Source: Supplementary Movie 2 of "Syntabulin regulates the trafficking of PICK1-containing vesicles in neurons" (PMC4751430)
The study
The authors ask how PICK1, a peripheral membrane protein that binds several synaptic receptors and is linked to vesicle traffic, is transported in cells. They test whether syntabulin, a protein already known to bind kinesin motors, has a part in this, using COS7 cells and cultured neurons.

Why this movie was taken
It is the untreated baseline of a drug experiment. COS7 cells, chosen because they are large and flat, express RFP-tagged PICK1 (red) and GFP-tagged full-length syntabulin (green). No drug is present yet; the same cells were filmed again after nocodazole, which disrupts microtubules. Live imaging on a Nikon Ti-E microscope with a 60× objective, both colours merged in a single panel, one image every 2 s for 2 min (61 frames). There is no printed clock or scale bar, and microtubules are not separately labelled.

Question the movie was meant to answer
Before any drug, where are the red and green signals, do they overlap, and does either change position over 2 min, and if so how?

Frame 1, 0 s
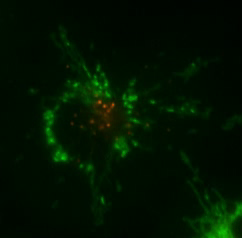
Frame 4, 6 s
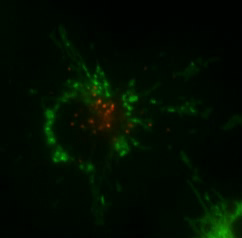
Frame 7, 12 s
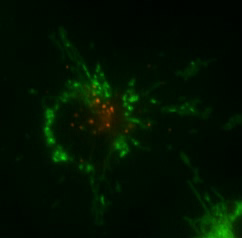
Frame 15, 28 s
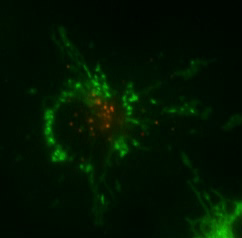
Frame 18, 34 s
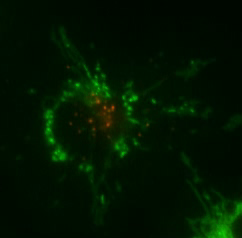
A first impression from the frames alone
PICK1 carriers run both ways with no visible syntabulin structure accompanying them. The study asks whether syntabulin carries PICK1. Here the clearest PICK1 runs (18-20 s outward, 28-34 s back, 50-52 s inward, 56-58 s outward, 60-66 s inward, 82-90 s over the nuclear area) leave the neighbouring syntabulin strand, rod or clump in place. Syntabulin-positive organelles barely translate. Inference: either the syntabulin acting on PICK1 vesicles is far dimmer than the organelle pool, or these runs use other adaptors, and the bright pool (probably mitochondria) is not the relevant one. Dim syntabulin on carriers cannot be excluded, because the merged, compressed channels mix signal in PICK1 puncta.

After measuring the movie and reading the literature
Dim green spots ride with moving PICK1
Moving PICK1 dots look as if they travel without syntabulin, but after the bright stationary green is subtracted, 21 of 26 moving dots in this one cell carry a faint green signal along, which fits the paper's report that the two proteins move together, though red dye leaking into green was not controlled.

What cannot be tested comes first: no cell with PICK1 alone and no raw channels are available, so RFP leaking into green is not excluded by a control.

The first reader saw PICK1 carriers run in both directions past syntabulin structures that stayed put, with nothing green travelling along. The runs are real. One carrier steps outward about 7 pixels at 18-20 s and returns by 34 s; others run inward, and one at the nuclear margin reverses. Drift is at most 0.35 pixel. Bright green objects shift 0.7 pixel or less during these runs.

The missing green is the part that fails. The green channel alone shows a small spot on the first carrier that leaves with it, and green kymographs, once stationary signal is subtracted, repeat the clearest red traces. Of 26 moving red tracks, 21 carry more green than every one of 16 shifted copies of the track, and 17 also exceed the worst case of a compression model. Read in reversed time order, the same positions give 0.5 grey levels instead of 7.8.

An accidental green dropout at frame 19 tests compression: the green/red ratio falls to 0.68 of its neighbours (0.61-0.76), where true green falls to about 0.57 and pure compression would stay near 1. Green also trails red along the path by 0.15 frame, as sequential exposures would give; stale chroma gives the opposite sign.

Some results go against this reading. Five tracks fail, 8 of the 27 fastest observations have little green, and ratios in this cell are narrow, as leakage would give. In movie 1 and after nocodazole, ratios differ between dots and are stable for each, which fixed leakage does not predict. Counts in the other movies are 45/46, 6/6, 32/32, 41/41, and 3/3 in the co-cluster control, from three full-length-syntabulin cells including this one, plus the control movie.

I conclude, at about 0.75, that most moving carriers in this cell bear dim syntabulin. The reader's first option, a carrier pool far dimmer than the stationary pool, is supported; the use of other adaptors is untested, since co-movement shows neither which adaptor nor which motor acts.

The paper already reports co-movement on small puncta, in both directions, beside syntabulin-containing structures, with a weak green kymograph trace in Fig. 3B. Fig. 3C shows this cell, with the green inset dominated by static signal, which explains the first impression. Only the count and the artefact tests are added here.

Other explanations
1. RFP bleed or autofluorescence in the green filter, with carriers lacking syntabulin. Seen for it: narrow ratios in this cell; it would also scale at frame 19 and lag. Against: dot-specific stable ratios in the other movies. Untested directly. About 0.15.
2. Video compression only. For: model up to 0.31; 9 of 26 tracks do not exceed that. Against: frame-19 ratio 0.68, CI 0.61-0.76, where pure compression predicts about 1; the lag has the opposite sign to stale chroma. About 0.03 as sole cause; it contributes about a quarter.
3. Mixed population: a minority of carriers without syntabulin. For: 5 of 26 tracks fail and 8 of 27 fastest observations are at or below 0.18. Against: failures lie mostly near bright or changing green, and four of the five have ratios of 0.23-0.51; carrier B shows green when slow; speed blur. About 0.15, compatible with the best explanation.
4. Other adaptors or motors acting on syntabulin-positive carriers. Untested. Dynein for inward runs is established knowledge in general, not shown here. Co-movement does not decide it.

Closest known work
PMC4751430 (source, opened by passages): same two pools, co-movement and two directions. What is left beyond it: a count in this cell (21 of 26) and artefact tests, both from a compressed merge. PMC5132087 (opened by passages): KIF1A-GFP and BACE1-mCherry co-move both ways in axons, other cargoes show little or no co-migration; same kind of test, different proteins and cells. PMC3635858 (opened by passages): PICK1 and phogrin co-cluster and move together in INS-1E cells at 2-s intervals; mobile PICK1 carriers, not syntabulin. PMC10287671 (abstract only): syntabulin carries syntaxin 1B; PICK1 not mentioned in the abstract.

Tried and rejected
Tracking raw red picked up compression ghosts on bright green; replaced by background-subtracted spots with bright green masked. Nearest-neighbour following lost carriers at fast steps; replaced by kymographs and linked transient spots. Ratio heterogeneity within this movie cannot rule out bleed, because track ratios are narrow. Red haze cannot bound bleed, as diffuse syntabulin is not separable. The 608 spots of a check are repeated looks at fewer carriers, so the claim now rests on 26 tracks; tracks may still be fragments of one carrier.

